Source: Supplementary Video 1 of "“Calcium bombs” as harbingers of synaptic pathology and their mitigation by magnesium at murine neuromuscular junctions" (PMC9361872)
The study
The authors use omethoate, an organophosphorus compound that inhibits acetylcholinesterase, on isolated mouse nerve-muscle preparations, and study what nerve stimulation then does at neuromuscular junctions.

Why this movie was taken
To look at a single junction while its nerve is stimulated. It is in a triangularis sterni muscle, a thin muscle, from a thy1.2YFP16 mouse. YFP (shown green) labels motor neurons and motor nerve terminals; it is a structural marker, not a calcium or activity sensor, and the muscle fibre is not labelled. The muscle had about 1 h in 100 µM omethoate, plus µ-conotoxin GIIIB, which blocks muscle sodium channels and so muscle action potentials. The intercostal nerve received two 20 Hz trains (0.5 s in the caption, 1 s in a figure legend), 20 to 30 s apart. A green box at lower left appears only during stimulation. Single view; frame interval and scale are not given, and about half the frames are duplicates.

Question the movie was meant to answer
Does the labelled terminal change in position, shape or length around each stimulus train, and how do the two trains compare?

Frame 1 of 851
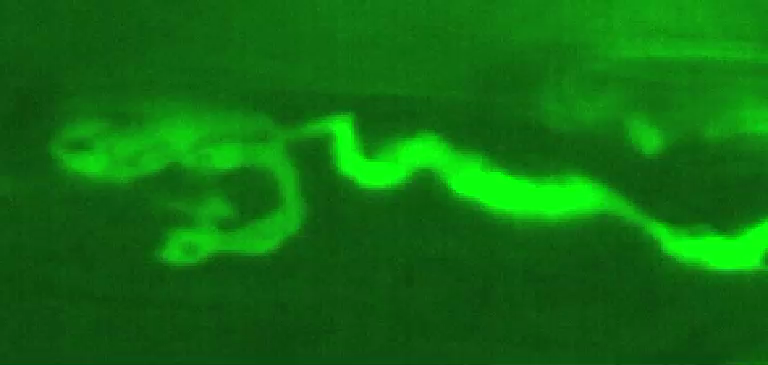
A single motor axon supplies this junction, its cytoplasm filled with YFP. It runs in a slack, wavy course to a terminal that splits into a larger cluster of looping branches and a curved arm ending in a small ring. The axon's wide segments shine brighter than the thinner terminal branches, as expected of a volume-filling label. The sharp narrowing between two wide segments is probably a node of Ranvier.

The unlabelled muscle fibre lies beneath the terminal. Normally, a nerve impulse releases acetylcholine, which opens endplate receptors; the depolarization triggers a muscle action potential, and acetylcholinesterase clears the transmitter within milliseconds. Here omethoate should have inhibited that enzyme, so acetylcholine released during a train should linger and build up. µ-Conotoxin spares the nerve but blocks muscle sodium channels, which should prevent propagated twitches. The experiment therefore asks whether prolonged receptor activation alone can act on the fibre at the endplate. Because the terminal adheres to the fibre, its shape can report local deformation of the muscle, though not calcium or nerve firing.

The junction is presumably at rest: no stimulation marker is present, and the branches are spread out with open gaps between them. This is the baseline; one frame cannot show whether the terminal is stationary.

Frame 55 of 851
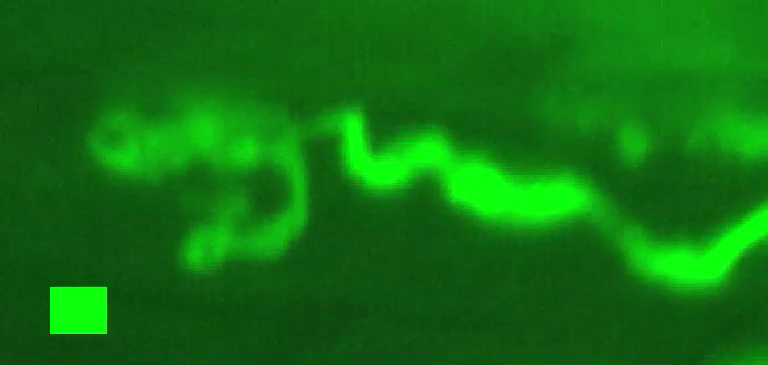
The muscle fibre under the junction has probably begun to contract, carrying the adherent terminal with it. Terminal and axon held still until stimulation began at frame 51 and were moving by frame 53, so force follows the nerve almost at once. By frame 55 the far end of the branch cluster has moved much further toward the axon's entry than the entry itself has moved, so the terminal is shorter by roughly a tenth and its small ring is squeezed. The more distant axon segments and a neighbouring labelled profile shift the opposite way, toward the terminal. This convergence argues against simple drift; blurring suggests the tissue also moved in depth, which makes the shortening approximate.

Nerve terminals are not known to shorten this fast, so muscle is the likelier source of force. In other mouse muscle, nerve stimulation still causes contraction in µ-conotoxin when acetylcholinesterase is inhibited (PMC9826304). Presumably, lingering acetylcholine keeps endplate receptors open, and calcium entry, depolarization-triggered release from internal stores, or both engage the myofilaments nearby. A twitch escaping incomplete conotoxin block, or pulling by neighbouring fibres, remains possible; how long the shortening outlasts the train will help.

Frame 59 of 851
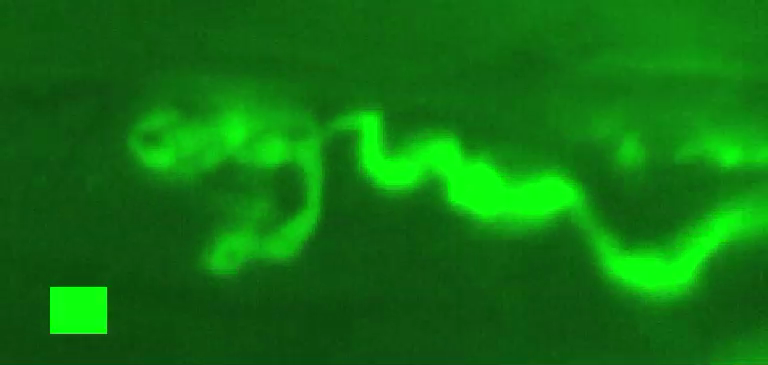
The contraction builds as the train continues, and the muscle beneath keeps gathering the terminal and its axon together. The far end of the branch cluster has moved about twice as far as the axon's entry, so the cluster is roughly a tenth shorter than at frame 55. The branches are also sharper now, making this shortening more trustworthy than the earlier estimate. The curved arm is mostly carried along.

The axon is probably folded passively: its bends near the terminal tighten, while its distant segment slides toward the junction. Both movements converge near the first wide axon segment, which stays almost still, so the shortening region extends beyond the terminal itself. Neighbouring profiles also shift inward slightly, so nearby fibres may be contracting or being dragged.

The inward movement continues without visible relaxation, as expected if lingering acetylcholine sustains endplate activation. However, fused residual twitches could look the same, and YFP cannot distinguish them.

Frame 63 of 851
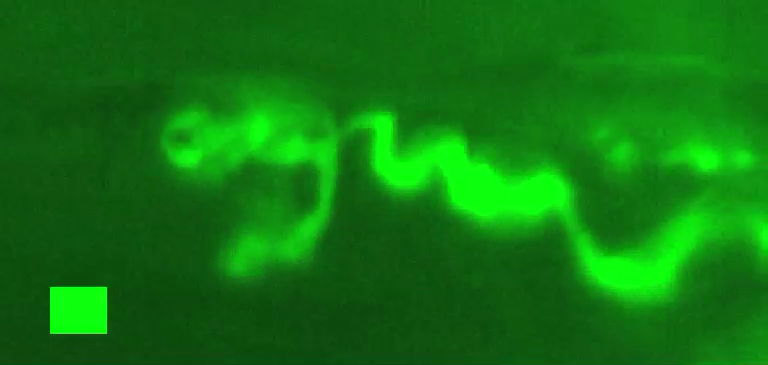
The muscle is still shortening under continued stimulation, and it has not begun to relax. The far end of the branch cluster has moved about twice as far as the axon's entry, leaving the cluster a further 8-10% shorter. The curved arm has mostly travelled with the entry and shortened less, by about 6%, perhaps because much of it runs across the fibre axis.

Inward displacement grows with distance on both sides of a nearly still point within the first wide axon segment. The trough of the distant axon bend has moved toward the terminal a little over half as far as the cluster's tip has moved the other way. The axon folds more tightly and more of it is drawn into view. Neighbouring labelled profiles show a similar gradient, so the strain extends beyond this terminal.

Accumulating acetylcholine could still drive this steady build-up at the endplate, but these movements alone cannot show that contraction is confined there: adjacent fibres may be contracting or being pulled. Relaxation after the train will be more informative.

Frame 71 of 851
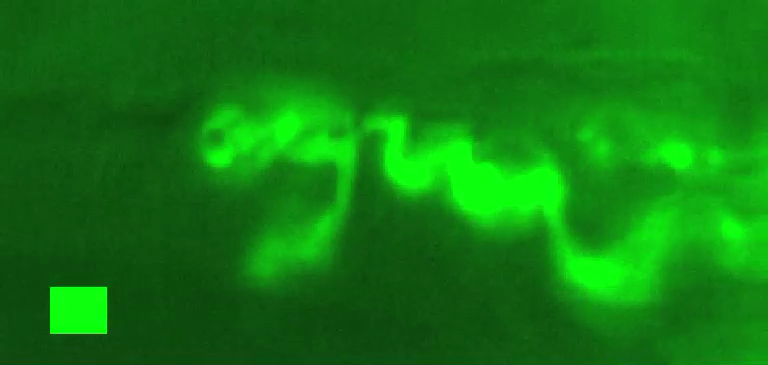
The muscle keeps shortening while the nerve is stimulated, but the contraction appears to be slowing. The branch cluster's far end advances most early in this interval and then by smaller steps, though duplicated frames make the rate uncertain. Overall it travels just over twice as far as the axon's entry, leaving the cluster roughly an eighth shorter than at frame 63. The curved arm's tip now moves slightly further than its base, so the arm is compressed a little as well as carried.

The near end of the first wide axon segment still barely moves, while the axon beyond and a neighbouring profile slide toward it, steepening the thin link between the wide segments. Such a stable centre fits contraction around the endplate region better than a pull from one end, but does not exclude neighbouring fibres.

Slowing could mean that activated sarcomeres are meeting resistance from less active, stretched parts of the fibre. Receptor desensitization or reduced transmitter release might also contribute, but no reversal shows that activation is fading.

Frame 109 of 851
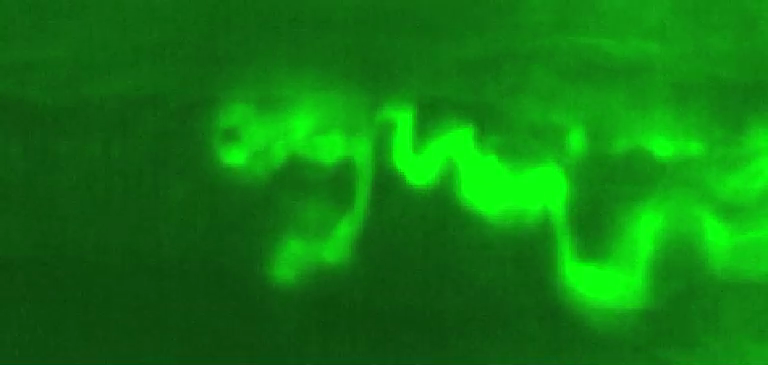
The contraction has nearly reached a plateau, and it is holding after the train rather than relaxing. After a last clear step early in the interval, the cluster and the axon's entry creep inward together, so the cluster keeps about the same length. The curved arm still compresses somewhat, its tip travelling further than its base, and the distant axon remains drawn toward the junction. A focus shift as the axon sharpens means these fine length changes are uncertain.

The stimulation marker disappears by frame 101, after about 50 frames, yet by frame 109 nothing has sprung back. That is about a sixth of the marked train length, or 0.1-0.2 s if the train lasted 0.5-1 s. A fast mouse fibre normally begins relaxing within tens of milliseconds of its last action potential, so fused residual twitches become less likely. Acetylcholine left uncleared by the inhibited enzyme is probably still opening receptors, keeping cytosolic calcium raised near the endplate; slowly relaxing contractions localised to junctions are known from other anticholinesterase-treated muscle (PMC9826304). Slow calcium removal could contribute, and only a longer view will show the decay.

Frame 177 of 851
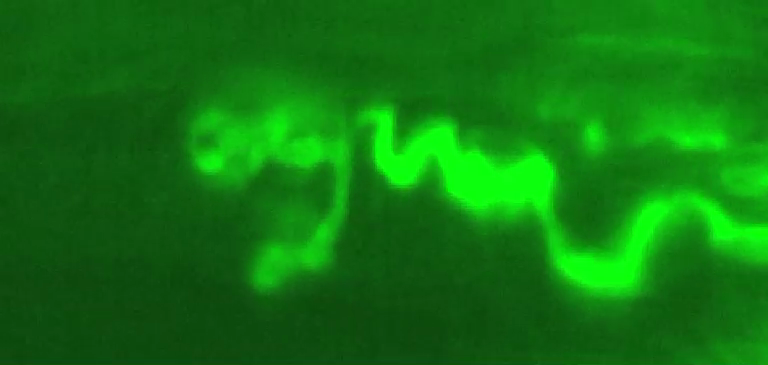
The muscle holds its contraction well beyond the train, then begins to relax with gathering speed. Terminal and axon barely move through frame 143, so the hold after stimulation lasts nearly as long as the marked train itself, further weakening the fused-twitch explanation. From about frame 147 the terminal slides back outward, while neighbouring labelled profiles and the far arch of the axon move the opposite way, so this is re-extension rather than drift.

The branch cluster returns almost as a unit, with its tip and entry travelling nearly equally, and stays compressed. Most lengthening lies beyond it, where the axon's thin link slackens. The first wide axon segment, nearly still during shortening, now moves with the terminal, so it does not mark a fixed centre of contraction.

Falling acetylcholine or receptor desensitization, with calcium pumped back into stores, probably lets cross-bridges detach. Muscle under the terminal may relax last because its receptors are still activated, but relaxing neighbouring fibres could also produce the shift.

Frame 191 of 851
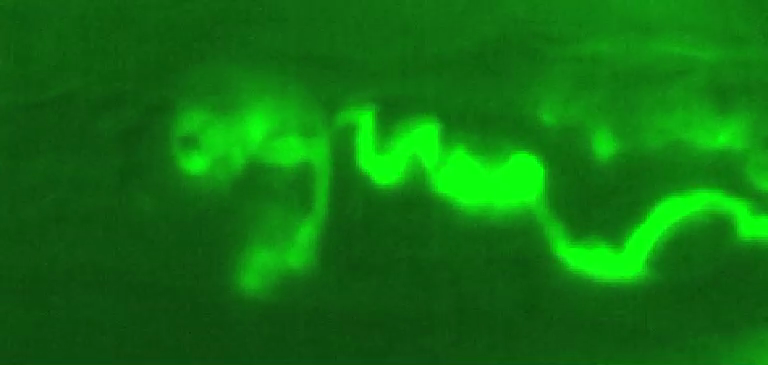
The muscle keeps relaxing, but unevenly: the stretch under the terminal remains contracted while tissue along the axon re-extends. The terminal moves outward as the distant axon and a neighbouring profile move the other way, so their separation is real lengthening. Most of it occurs early, by about frame 184, and then nearly stalls, though duplicated frames make the rate uncertain.

The cluster's tip moves outward no further than its entry, perhaps slightly less, so the cluster has not lengthened. The axon takes up the change passively: its bends near the terminal stay as tight as at the plateau, while its first wide segment lengthens a little and its distant arch opens and flattens. The near end of the distant wide segment is now almost still, so the balance point has shifted along the axon.

Residual acetylcholine and raised calcium probably keep sarcomeres beneath the endplate active longest, as earlier suspected. Elastic recoil of less active muscle or relaxation of neighbouring fibres could contribute, and the changing focus limits confidence in small length differences.

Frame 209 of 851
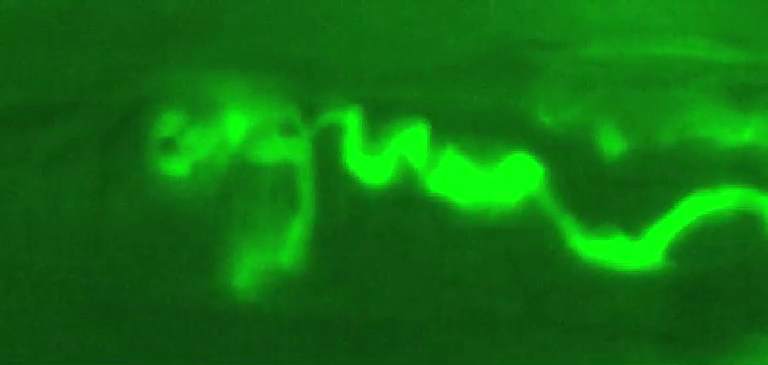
The muscle beneath the terminal is probably now starting to relax, joining the re-extension already under way along the axon. For the first time in this relaxation the branch cluster's tip moves outward further than the axon's entry, by very roughly half again, and the looping branches open slightly. The cluster regains only about a twentieth of its length, so it remains well short of its resting extent.

The axon unfolds as the muscle lengthens. Its bends near the terminal spread, while the distant arch slides away and flattens. The end of the first wide segment furthest from the terminal barely moves, and displacement grows with distance on both sides, so this is stretch rather than drift. Neighbouring profiles also move away, meaning relaxation still extends beyond this junction.

This late start fits endplate activation fading last as acetylcholine disperses or receptors desensitize and calcium is resequestered. Passive stretching by surrounding muscle is an alternative; the curved arm's tip lags behind its base, so recovery under the terminal is not uniform.

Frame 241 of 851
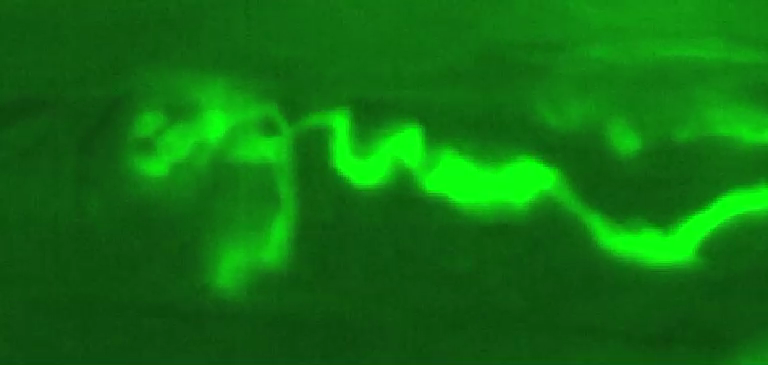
The muscle keeps relaxing, fastest early in the interval and then more slowly, so two to three train-lengths after the train the contraction is still fading. Most of the recovered length again lies along the axon. The terminal and the distant axon separate, and the thin axon stretches at the terminal's entry and between the wide segments lengthen visibly. The balance point has shifted back to the near end of the first wide segment, with displacement growing on either side as it did during shortening.

The branch cluster's tip and entry move outward almost equally, so it is carried without clear lengthening. The previous note's idea that muscle under the terminal had joined the relaxation is therefore weakened; that small gain was brief, or passive stretch.

Sarcomeres nearest the endplate are probably still held by residual receptor activation and calcium, while tissue farther away recoils. The slowing would fit spent elastic recoil or a slow tail of transmitter removal, but a neighbouring profile also moves away, so surrounding fibres may contribute.

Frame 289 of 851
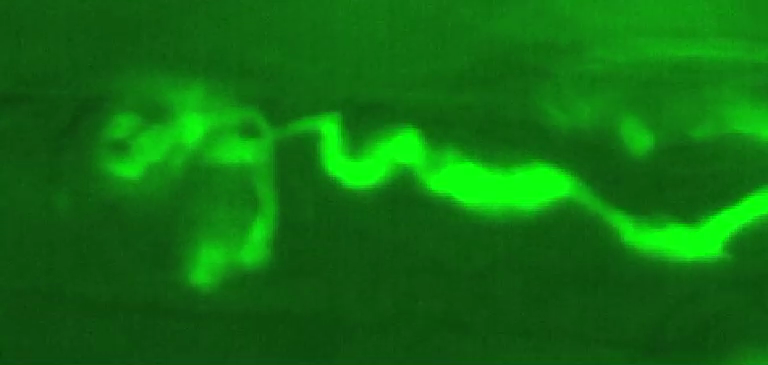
The muscle under the terminal now re-lengthens along with the tissue beside the axon, so contraction close to the endplate is probably fading at last, three to four train-lengths after the train. The branch cluster's tip moves outward more than half again as far as the axon's entry, lengthening the cluster by about 7% and opening its loops. This revives the late-relaxation idea doubted at frame 241, although the cluster remains well short of its resting length.

Movement is fastest early, then slows without stopping, as expected if residual acetylcholine and calcium clear gradually; passive pull from surrounding muscle could also contribute. The near end of the first wide segment stays almost still while the axon beyond slides away, and the axon's bends and thin link spread proportionally more than the cluster, so recovery at the terminal still lags. A neighbouring profile moves only about half as far as the nearby axon, hinting at stronger strain along this junction's own fibre, though depth differences or axon slack could explain this.

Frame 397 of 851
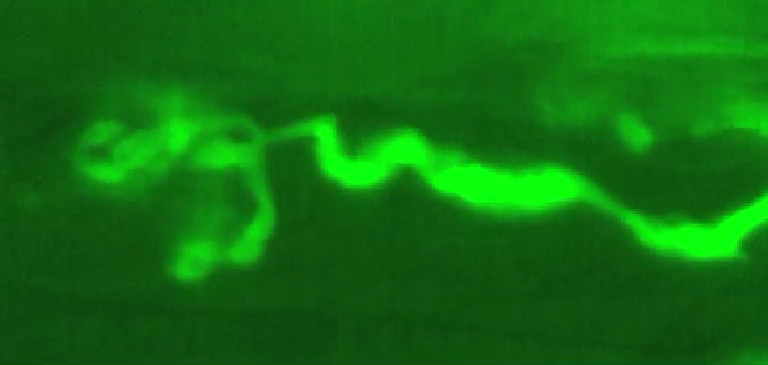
The muscle directly under the terminal is now re-lengthening more, in proportion, than the tissue beside the axon. This suggests that the contraction nearest the endplate is fading last, four to six train-lengths after the train. The branch cluster's tip moves outward more than twice as far as the axon's entry, lengthening the cluster by roughly 9% and opening its loops. The axon's course stretches by only about 5–6%, reversing the earlier lag at the terminal. The curved arm also extends and its tip ring reappears, although refocusing may help reveal it.

The balance point has shifted to the bends near the terminal. The neighbouring profile is now almost still while the nearby axon keeps sliding away, strengthening the case for strain along this junction's own fibre, with axon slack still a possible contributor.

Movement is quickest early, then creeps on, fitting gradual loss of receptor activation and calcium reuptake against weak elastic recoil. The cluster remains about a fifth short of its resting length.

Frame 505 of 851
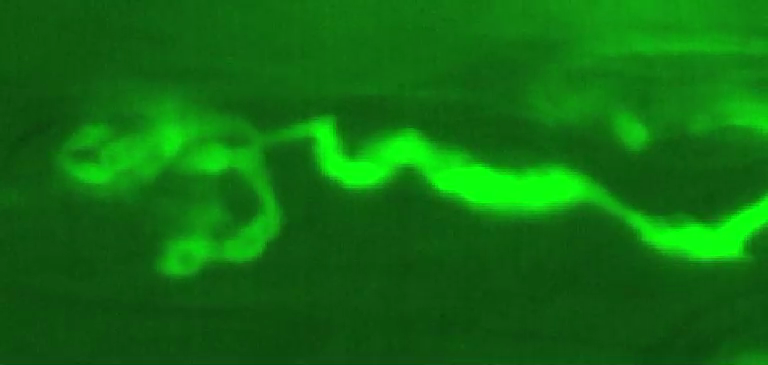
The last visible relaxation is now concentrated in the muscle directly under the terminal, which keeps re-lengthening slowly while tissue along the axon has almost stopped. The branch cluster's far tip creeps outward as the axon's entry barely moves, adding roughly 8% to the cluster and opening its end loop. The curved arm extends even more in proportion, its tip moving outward and its bend slightly the other way, so this is local stretch rather than drift. The axon course lengthens by only about 2%, and the neighbouring profile is nearly still.

This supports the idea that contraction persists longest at the endplate. Slow loss of acetylcholine or receptor desensitization, followed by calcium reuptake, probably sets the pace, though viscoelastic recovery could look similar. Eight train-lengths after the first train the cluster is still about a seventh short of its resting length, while the axon's course has fully recovered.

The second train has not appeared.

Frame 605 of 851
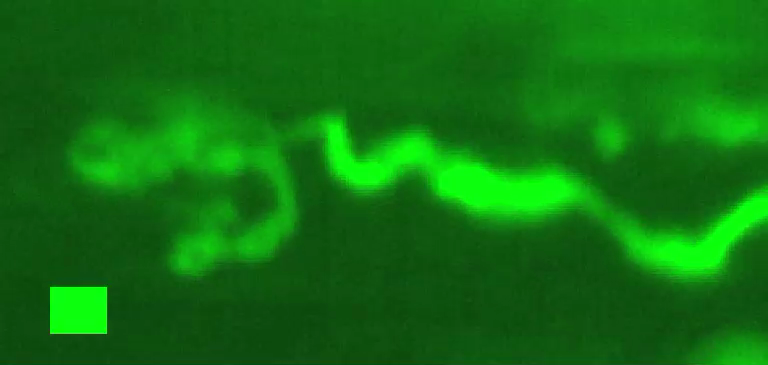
The muscle contracts again as the second train begins at frame 601, so after the first response its nerve still releases transmitter and enough endplate receptors remain responsive. Before the train the axon is still, but the terminal's far tip keeps creeping outward, adding about 7% to the cluster; this is the tail of the earlier relaxation, and the cluster is still 6-10% short of its original length.

With stimulation on, the terminal slides toward the axon while the distant axon slides toward the terminal. They converge around the first wide segment, as in the first train. This time the cluster's tip moves only slightly further than its entry, so the cluster is mostly carried with little clear shortening, although depth blur limits that comparison. The axon's course shortens instead, presumably folding passively.

Lingering acetylcholine probably drives this contraction too. However, the neighbouring profile moves at least as far as the nearby axon, so the late first-train evidence for strain confined to this junction's own fibre is weakened; neighbouring fibres may be contracting as well.

The trains start 550 frames apart, only eleven marker-lengths. That cannot fit both a 0.5–1 s train and a 20–30 s gap, so the movie is probably cut or unevenly timed.

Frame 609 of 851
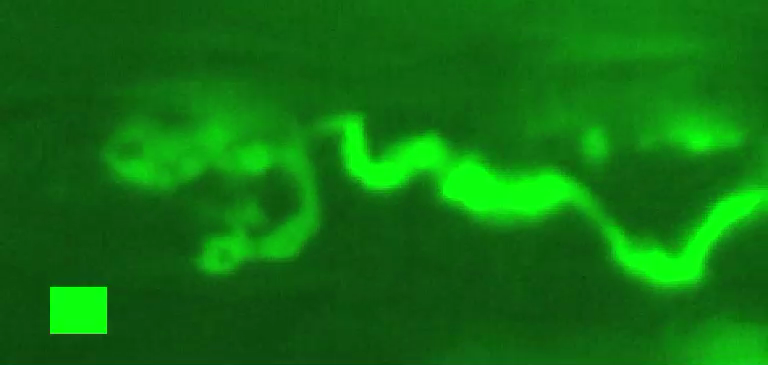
The muscle under the terminal is now clearly shortening again, so the second train is producing local compression as well as bulk movement. The branch cluster's tip moves half again to twice as far toward the axon as the axon's entry does, making the cluster very roughly 6% shorter. This goes beyond the previous note's picture of a cluster merely carried along, and the sharper branches make it more reliable. The curved arm moves in with its tip slightly ahead of its base.

The same pattern appeared early in the first train, so the endplate probably responds again through lingering acetylcholine, but more weakly. Eight frames after stimulation began, the cluster has lost under a tenth of its pre-train length, against nearly a fifth at the same point before; the axon's course is more nearly matched. Receptor desensitization, reduced release or the incomplete recovery could explain the difference.

The far end of the first wide segment is nearly still, while the distant axon slides toward the terminal and its thin link steepens. Neighbouring profiles keep pace and move further with distance, so adjacent fibres are still contracting or being dragged. Nothing has slowed yet.

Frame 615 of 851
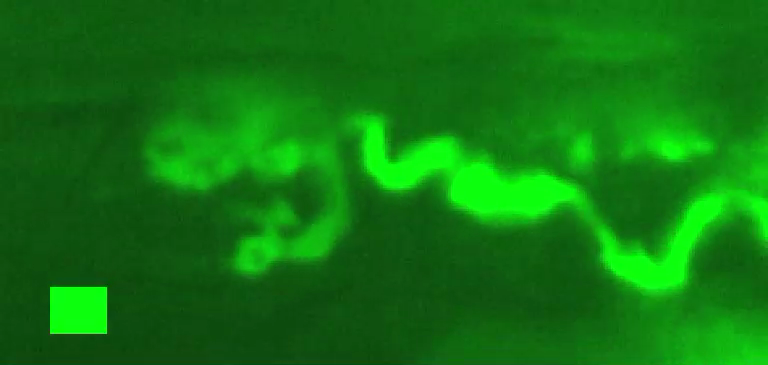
The second contraction keeps building, slightly more slowly than before, without relaxation while stimulation continues. The branch cluster's tip moves further toward the axon than the axon's entry does, leaving the cluster roughly 6-8% shorter, and the curved arm's tip slightly outruns its base. Muscle under the terminal is therefore still shortening, probably because each impulse adds acetylcholine faster than it can disperse. The pattern resembles the first train, but the local response is clearly weaker: fourteen frames after stimulation began, the cluster has lost about an eighth of its pre-train length, against about a third then. Desensitized receptors or depleted release may be limiting it, though the cluster also started slightly short.

The far end of the first wide segment remains nearly still. Beyond it the axon bends more steeply, and a further descending stretch is drawn into view, presumably as passive folding. The neighbouring profile moves at least as far as nearby axon, and its more distant part moves furthest. The contraction therefore still cannot be confined to this junction's own fibre: neighbouring endplates may be responding too, or their fibres may simply be dragged.

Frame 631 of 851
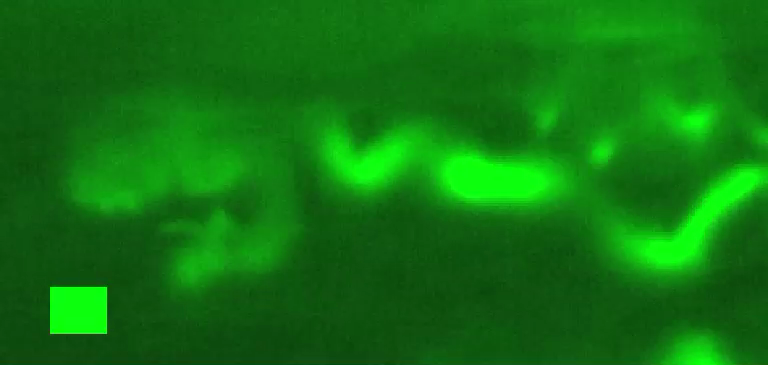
The second contraction reaches its limit and then the muscle abruptly re-lengthens while the stimulation marker is still on. The terminal takes one last small step inward by about frame 621, carried with little further shortening, and holds until frame 627. By frame 629 tip and entry have jumped outward, and by 631 the cluster is very roughly a tenth longer than at its shortest. The distant axon slides the other way and its arch opens, so this includes real stretch. However, the plane of view changes at the same moment: the terminal blurs while other labelled profiles sharpen.

After the first train the contraction outlasted the marker, and release took hundreds of frames. Here the tip leaps outward more than twice as fast as it ever moved inward. Receptor desensitization left by the first train, or less transmitter release, could let the endplate response fail sooner, but neither readily explains so sudden a release. Nearby fibres letting go, movement of the whole preparation, missing frames or a misplaced marker could, so I would not yet conclude that the second response is shorter.

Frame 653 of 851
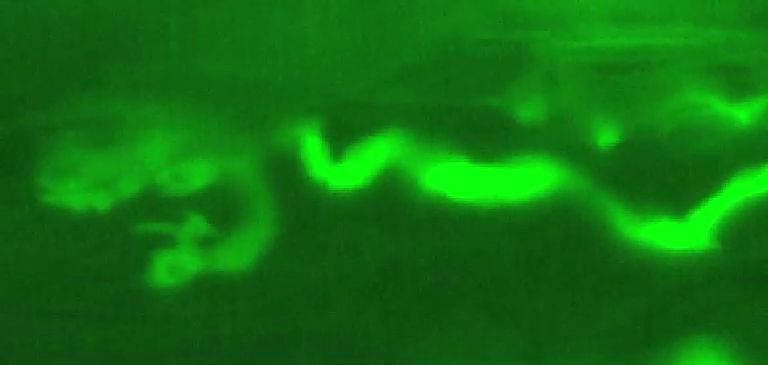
The muscle keeps re-lengthening while the nerve is still being stimulated, quickly until about frame 638 and then ever more slowly, and it has almost settled by the time the marker disappears between frames 651 and 653. The marker lasts about as many frames as in the first train, yet then the contraction held beyond its end. The second response now does look shorter, unless the marker is misaligned or frames are missing.

The branch cluster's tip moves out further than the axon's entry, adding about 7%, so by about frame 645 the cluster is already back to its pre-train length; the ring on the curved arm reopens. Along the axon a few percent of shortening remains. The far end of the first wide segment moves little and the distant axon slides away, so this is stretch, though blur limits these figures.

Receptors desensitized by lingering acetylcholine are a plausible cause, since impulses no longer sustain force; falling transmitter release would look the same. One neighbouring profile moves away much further than nearby axon while another hardly moves, so relaxing adjacent fibres may contribute.

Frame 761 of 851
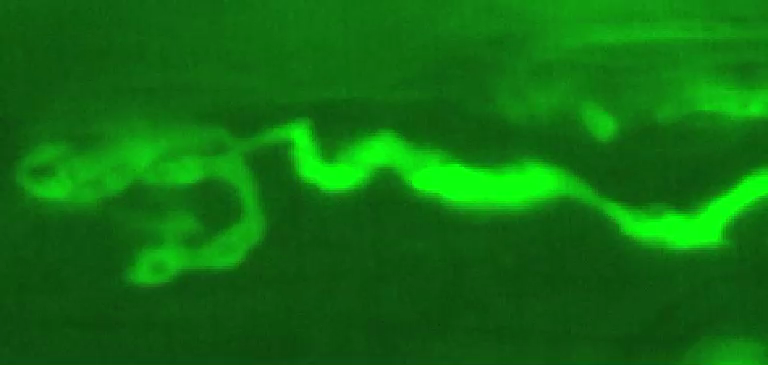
The muscle keeps only a small remainder of the second contraction after the train, then lets it go slowly. The branch cluster already has its pre-train length, while the axon's bends near the terminal remain tighter than before the train. Nothing moves through frame 671. From about frame 681 to 707 the terminal and first axon bends slide outward and the distant axon slides slightly the other way, restoring the axon's course, with a creep that is nearly spent by 761.

The branch cluster's tip moves outward up to half again as far as the axon's entry, so the cluster lengthens by only about 3%, passing slightly beyond its pre-train length as recovery left over from the first train continues. This movement coincides with the terminal coming back into focus, so part of it is probably the muscle settling in depth rather than lengthening along the fibre.

Slow loss of acetylcholine or receptor desensitization, followed by calcium reuptake, could set this tail, but viscoelastic recovery is as likely for so small a change. One neighbouring profile moves away further than the axon and another barely moves, so relaxation in nearby fibres remains unresolved.

